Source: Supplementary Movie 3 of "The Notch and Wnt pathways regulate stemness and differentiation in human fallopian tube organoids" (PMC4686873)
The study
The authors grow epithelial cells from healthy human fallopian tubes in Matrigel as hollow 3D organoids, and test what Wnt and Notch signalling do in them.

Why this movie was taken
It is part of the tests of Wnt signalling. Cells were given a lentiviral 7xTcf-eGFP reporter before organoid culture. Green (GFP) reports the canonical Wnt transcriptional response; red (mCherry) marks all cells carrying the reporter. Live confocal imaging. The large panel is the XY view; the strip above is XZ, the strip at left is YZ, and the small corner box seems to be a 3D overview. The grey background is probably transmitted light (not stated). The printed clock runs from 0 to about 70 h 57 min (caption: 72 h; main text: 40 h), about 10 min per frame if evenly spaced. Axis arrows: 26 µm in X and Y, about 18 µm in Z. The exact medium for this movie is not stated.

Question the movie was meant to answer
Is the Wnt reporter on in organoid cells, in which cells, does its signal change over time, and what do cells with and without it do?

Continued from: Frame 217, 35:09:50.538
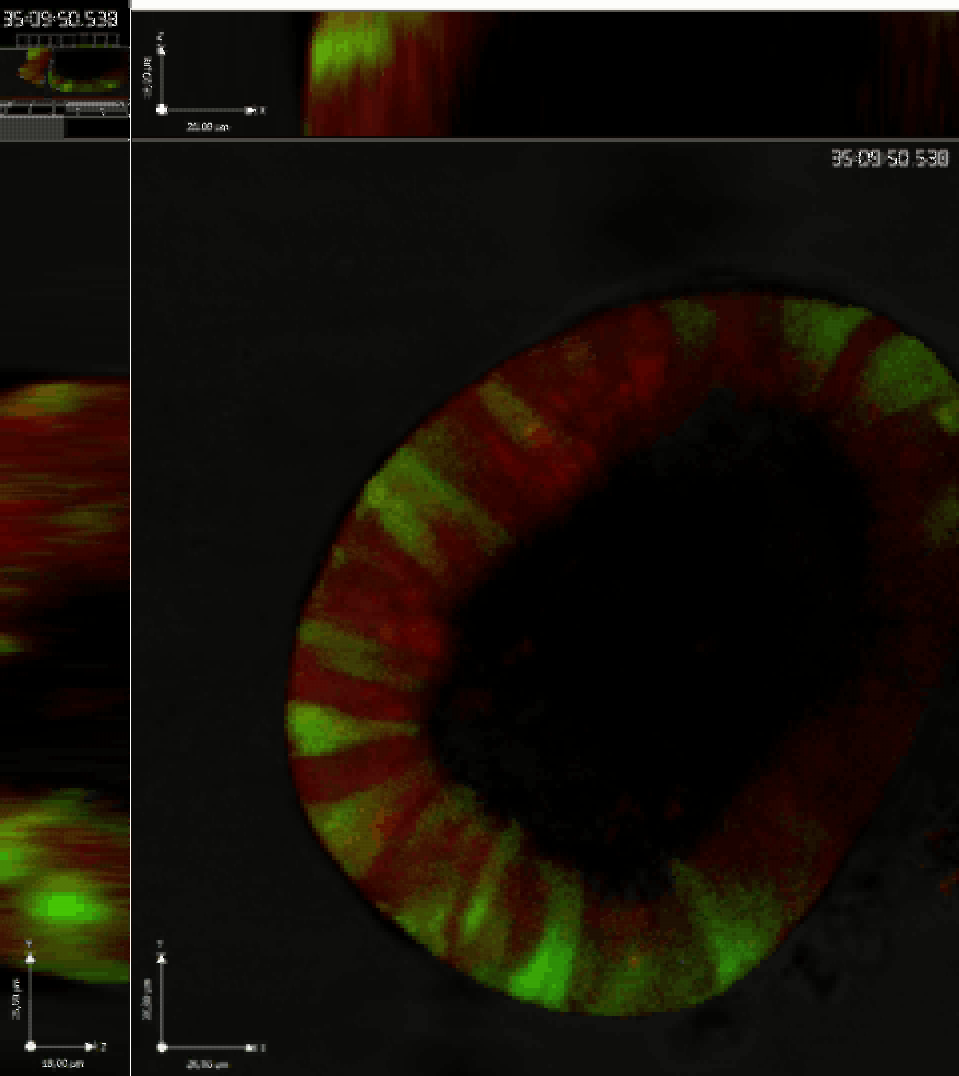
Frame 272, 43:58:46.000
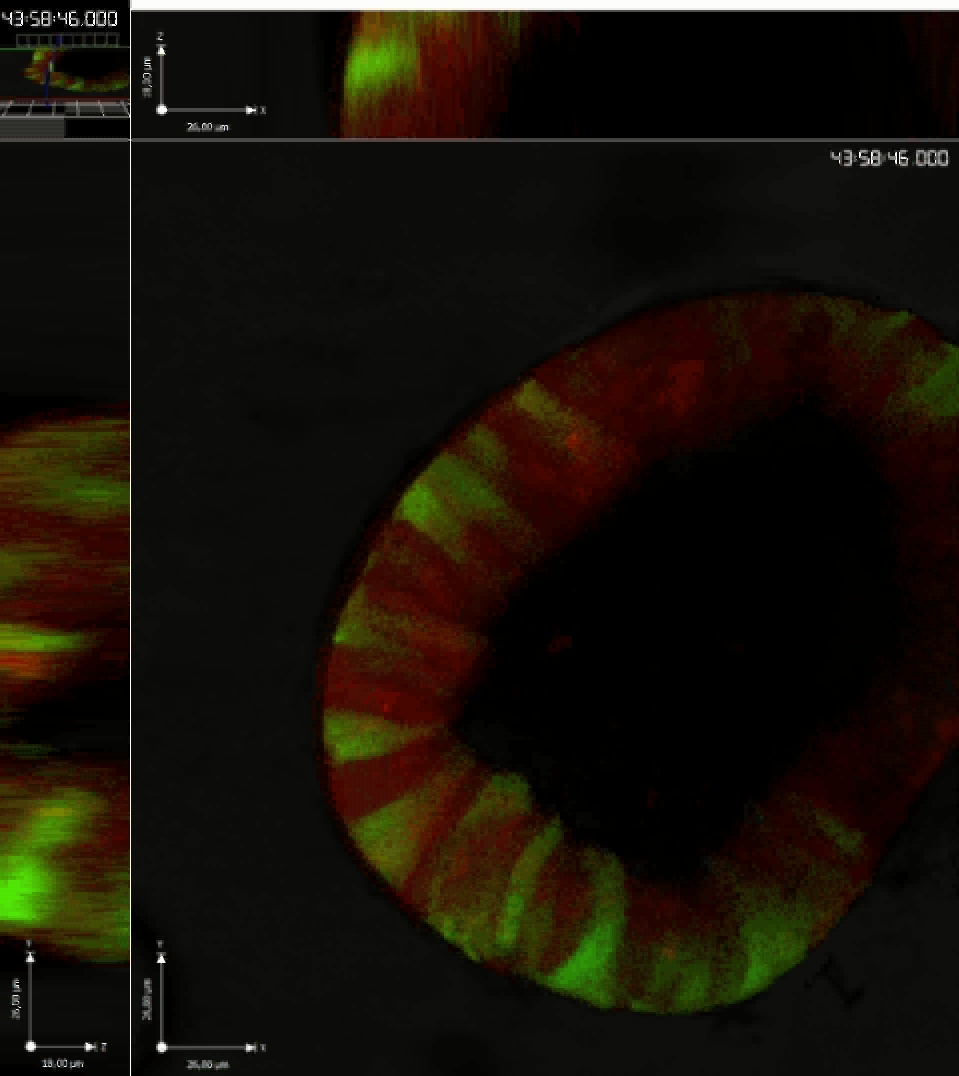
The Wnt reporter stops rising over these nine hours and begins to fall at the strong end, where mean GFP drops by about 15% while mCherry falls only slightly; the side wall holds nearly steady. Responders and GFP-poor neighbours remain interspersed as the organoid drifts by about 10 µm. In the weakly labelled opposite wall, a faint GFP stripe, distinct by about 38 h, persists as a narrow profile, the clearest sign yet that this wall can respond. Gradual β-catenin/TCF-driven eGFP accumulation would fit, but so would a responder entering the section.

Elsewhere, cells change in opposite directions. The flask-shaped cell loses its thin tip and dims to a shorter wedge. The bar above it breaks up: its GFP briefly sits mid-height, then forms a small basal spot beside a weak haze. In the upper wall, two patches nearer the far end fade, while low on the side wall GFP becomes clearer toward the lumen and the slender column extends into a curved bar. Columnar cells tilting through the plane explain such exchanges, while slow reporter decay could explain the gentler loss at the strong end. The wall there also looks thicker, about 35 to 40 µm. I see no clear division or cell loss.

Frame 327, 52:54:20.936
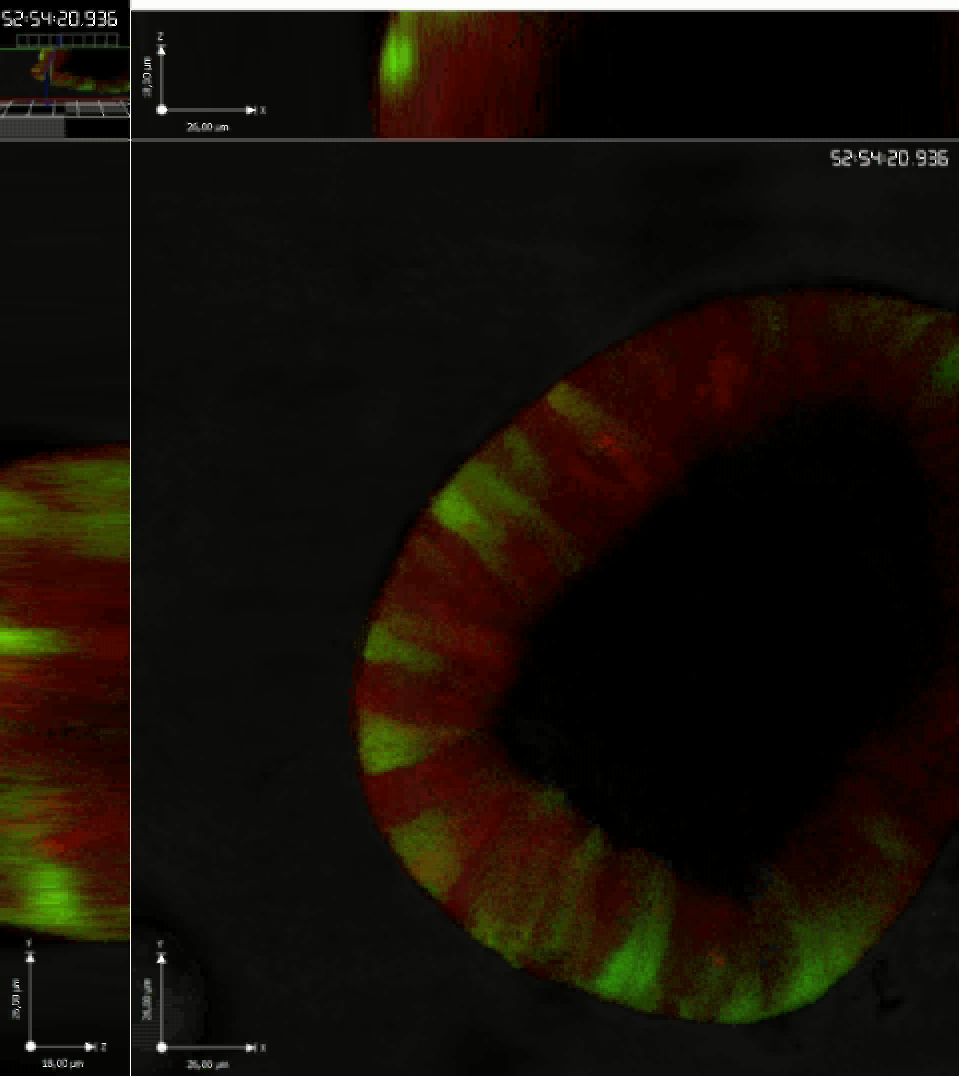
The Wnt response is still mosaic after another nine hours, but no longer confined to a minority: clear GFP occupies roughly half or more of the well-labelled wall, with mCherry-positive, GFP-poor neighbours between. Mean GFP falls by about a tenth, more at the strong end and low on the side wall, while mCherry barely changes. Slow eGFP decay after weaker β-catenin/TCF transcription could do this, as could the best-labelled parts of those cells leaving the plane. The organoid drifts roughly 9–12 µm, mostly before about 50 h, then nearly stops. In the YZ view the lumen gives way to epithelium by 47 h because the drifting wall enters this fixed plane; the lumen stays open in XY.

Individual profiles keep changing in opposite directions. The haze beside the basal spot becomes a compact wedge by about 50 h. The former flask-shaped cell stays bright, but the wedge below it loses its apical part, and the curved bar low on the side wall fades. At the strong end, the bright column looks broader and GFP strengthens farther along. Columnar cells shifting through the section fit these mixed changes best.

The opposite-wall stripe blurs to a weak patch, making lasting activation there less certain. I see no clear division or cell loss.

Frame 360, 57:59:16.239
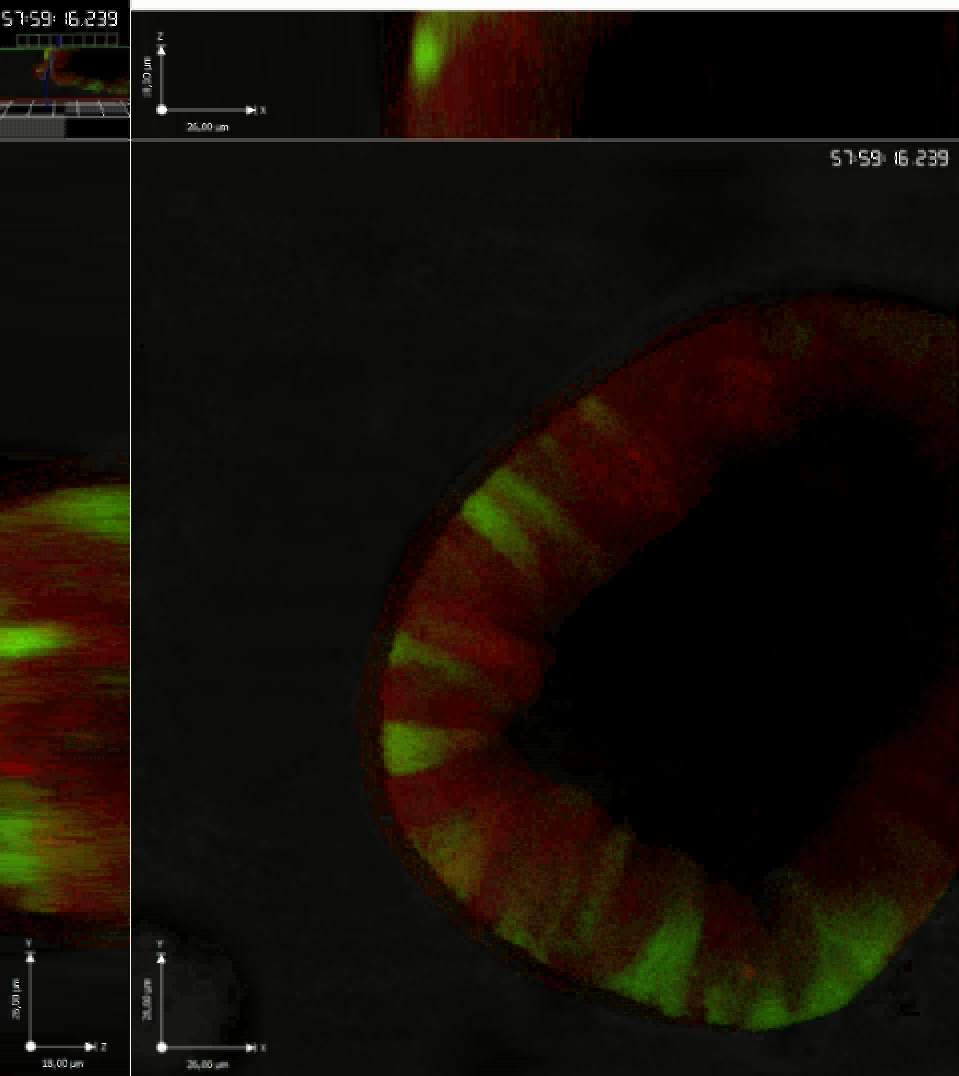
The Wnt response stays with the same recognisable cells for another five hours, again alongside mCherry-positive, GFP-poor neighbours. Mean GFP over the wall falls by about 15% and mCherry by about 10%, so much of this dimming is probably optical. The organoid's drift, which had nearly stopped, resumes after about 54 h: responders and GFP-poor cells shift together by about 7 µm. The faint mCherry rim outside the side wall is probably a video remnant of the old position.

High on the side wall, the compact GFP wedge and the haze beside it resolve into two parallel columns, probably adjacent columnar responders. Below them, one wedge narrows basally and keeps a slender apical extension. The next divides at 55–56 h into a bright and a dimmer half, then returns as one compact wedge by about 57 h. Stable eGFP could not easily vanish and return that quickly through β-catenin/TCF transcription, so tilting or overlapping cells are likelier.

The upper-wall stripe shortens and dims, and the weak opposite-wall patch is barely distinguishable, further weakening evidence for lasting activation there. I see no clear division or cell loss.

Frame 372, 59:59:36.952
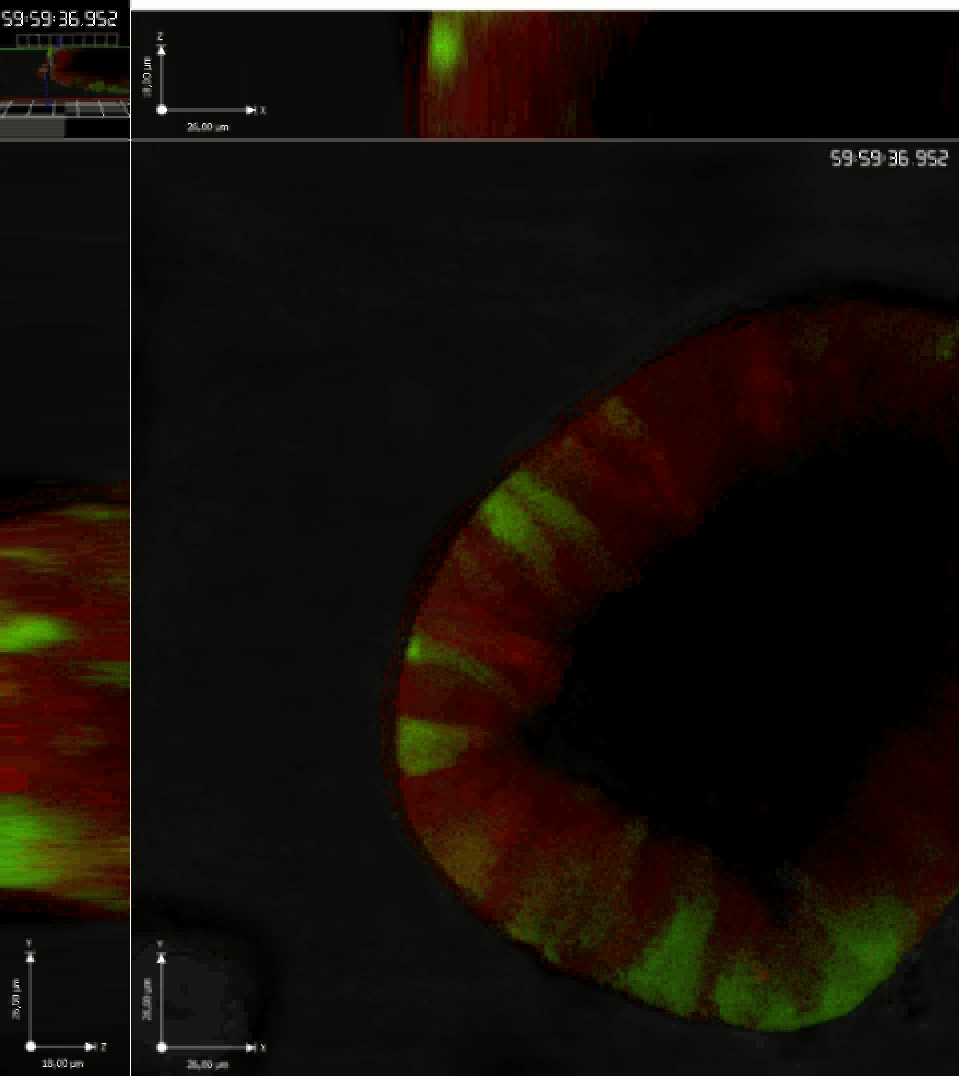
The Wnt response stays with the same cells over these two hours, covering somewhat under half to about half of the well-labelled wall, and no clear new responder joins them. The organoid keeps drifting, with responders and GFP-poor neighbours carried together by about 3–6 µm, slightly more in the upper wall than at the strong end, so it may also be turning a little. Early on, the old mCherry rim vanishes and the transmitted outline meets the epithelium, confirming that the rim was a remnant.

The two parallel columns high on the side wall and the compact wedge remain distinct. Between them, the slender wedge loses GFP width at its base by about 59 h, leaving a small bright basal spot joined to a thin apical process. Such reshaping without general dimming suggests a columnar cell tilting through the section, not Wnt shutdown. Low on the side wall, fine stripes blur into haze, which may be compression. A weak GFP spot at the far upper wall is too faint to call a new response. I see no clear division or cell loss.

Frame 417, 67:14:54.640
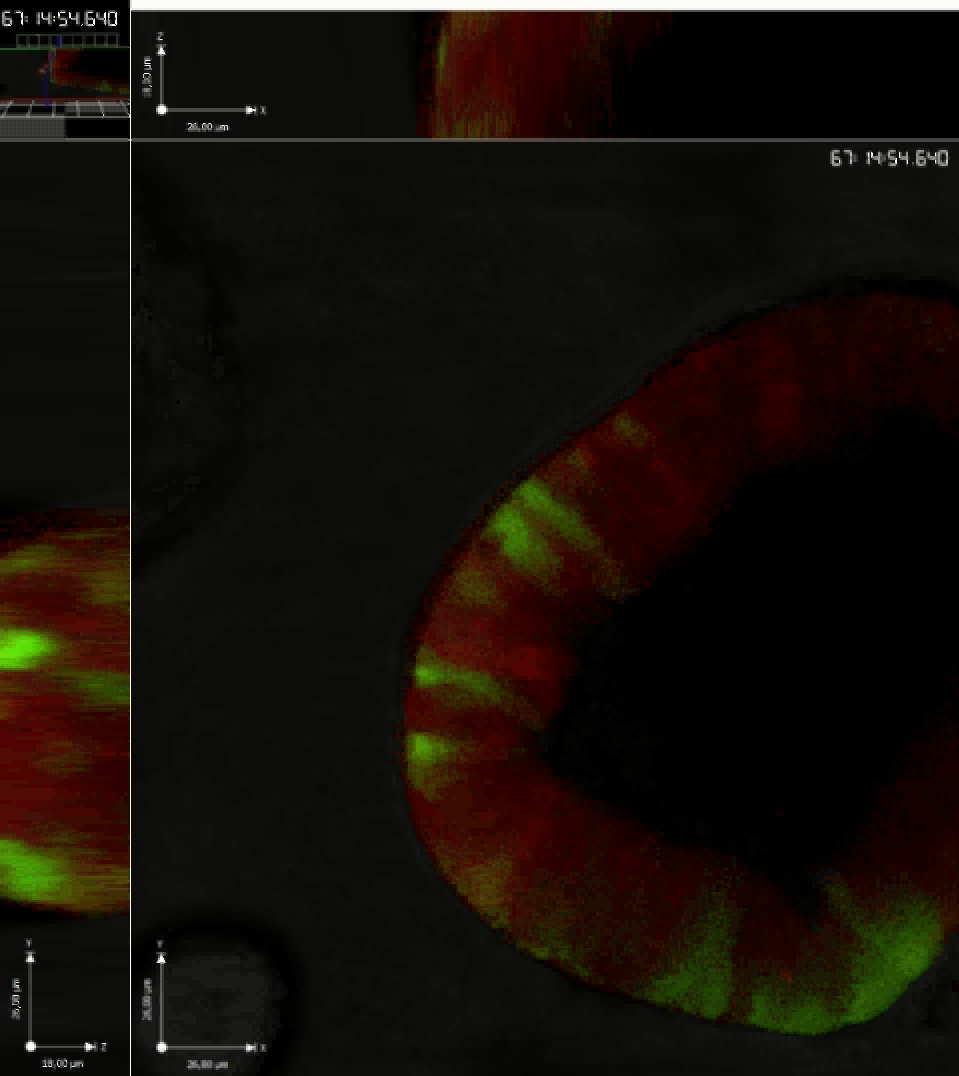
The Wnt response keeps to the same cells over seven hours, and no clear new responder joins, but its regional balance changes. At the strong end mean GFP falls by about a quarter and mCherry by about a tenth, while the paired columns high on the side wall stay almost as bright as before. Local reporter decay could explain this, since one cause acting on the whole organoid would dim both regions, although tissue leaving the field or plane at the strong end could contribute.

The organoid keeps drifting, but unevenly: strong-end responders move roughly 7–9 µm away from the side wall, while the side-wall cells slide about 4–7 µm toward the strong end. This supports the slight turning suggested earlier. An unlabelled neighbouring body also shifts the same way as the strong end, so gel or stage movement probably contributes.

Within the compact wedge, GFP narrows after about 62 h to a bright basal spot with a dimmer flank. The slender wedge instead keeps a continuous GFP process curving to the lumen, and the parallel columns above become better separated, one nearly reaching the lumen. Beside them, a dim basal patch strengthens late. Changing sections through tilted columnar cells fit these local changes best. I see no clear division or cell loss.

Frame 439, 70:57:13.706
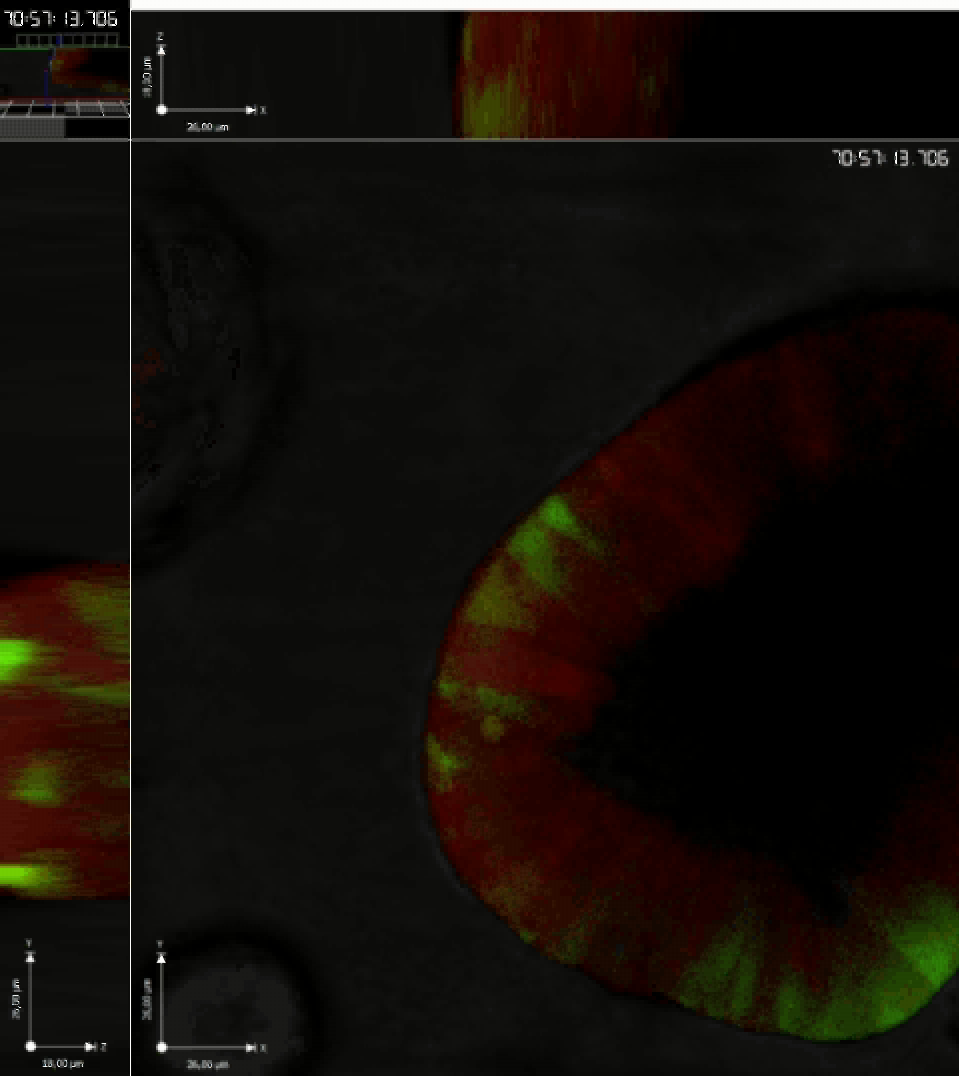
The Wnt response ends the movie as a mosaic, in somewhat under half of the well-labelled wall still in view, more than at the start but less than at 31–44 h. In these last hours GFP and mCherry dim by similar proportions, so this final fading is probably optical and not Wnt shutdown. The organoid drifts roughly 6–9 µm, and nearby unlabelled bodies shift the same way, so gel or stage movement probably contributes.

A round body about 6–7 µm across, positive for GFP and mCherry, becomes distinct by about 69:27 midway through the wall, between the slender and compact responders, and persists for an hour and a half to the end. It could be a fragment of a dying responder, or part of a responder cut in cross-section. It looks small for a dividing cell, and I see neither division nor shedding.

Meanwhile the slender responder's GFP process breaks into a basal spot and a mid-height piece, and the compact wedge dims and shrinks. Above them, the dim basal patch broadens into a wedge as the columns beside it lose apical GFP, and the faint upper-wall spot disappears. Changing sections probably explain most of this; local cell damage could add to the losses. Over 71 hours, I see a lasting, mosaic response whose signal rises, then declines in part of the wall.

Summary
Human fallopian tube epithelial cells form a hollow, columnar organoid here. In canonical Wnt signalling, stabilised β-catenin joins TCF in the nucleus. The 7xTcf promoter reports this as eGFP, with hours of delay on gain and loss. At 0 h, about ten cells or small groups show GFP, mostly at one end and along the side wall, among GFP-poor mCherry-positive neighbours. Mean GFP in the well-labelled wall then rises nearly threefold, first at the strong end (4–16 h), then along the side wall (to about 31 h), while wall mCherry stays nearly level. It stays high to about 39 h and roughly halves by 70:57. The fall is regional: it is steep at the strong end and low on the side wall, while two columns high on the side wall stay bright. mCherry falls by about a quarter, mostly late, so part is optical. On top of this, profiles brighten, fade, split and return within hours, more likely columnar cells moving through the optical plane. The wedge that brightens at 21–27 h fills the place of one that faded at 9–12 h. The organoid drifts about 75 µm, with slight turning, and partly leaves the field. The visible wall thickens from about 30–40 µm at 20 h to 45–50 µm after 40 h. The lumen stays open, and I saw no clear division or shedding.

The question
The movie answers this partly. The reporter is on in a mosaic of epithelial cells from 0 to 70:57, beside mCherry-positive cells with little or no GFP (0, 11:48, 23:23, 43:58 and 70:57). Clear GFP covers about a quarter of the well-labelled wall at first, over half at 31–44 h and about two-fifths at the end, depending on the threshold. The identity of these cells as secretory, ciliated or progenitor cells is not shown. Signal does change: the rise against level mCherry, seen through the imaged depth at the strong end, favours real eGFP accumulation. Drift, changing sections and stable eGFP prevent a firm conclusion for single cells, and leave the later decline less certain. GFP-positive and GFP-poor cells both stay in the wall and drift together. I saw no difference in division or loss, so the movie does not show whether responders are stem cells.

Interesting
First, responders are concentrated at one end, which also gains first and fades most. This could reflect a local Wnt source, clonal inheritance, uneven competence or uneven reporter expression. Related cultures were bathed in Wnt3A and R-spondin medium (PMC6423033); if this one was too, ligand supply alone would not explain the pattern. The clustering is clear, its cause unknown. Single-cell barcoding, Wnt ligand in situ hybridisation and nuclear β-catenin staining would separate these.

Second, columnar profiles change shape within hours: one wedge splits at 55–56 h and is compact again by about 57 h. Cells may tilt or slide past neighbours, or their nuclei may move; drift through the section could mimic this, and for much of 23–63 h the XZ view shows a bright responder roughly 15–20 µm from the plane of the main view. Confidence is moderate that geometry changes, low that cells actively move. Drift-corrected 3D tracking with membrane and nuclear labels would test it.

Third, a round body positive for GFP and mCherry, about 6–7 µm across, appears mid-wall by about 69:27 and persists to the end. It could be an apoptotic fragment or a cell cut in cross-section. Confidence is low. A caspase-3/7 dye, a nuclear label and longer z-stacks would decide.

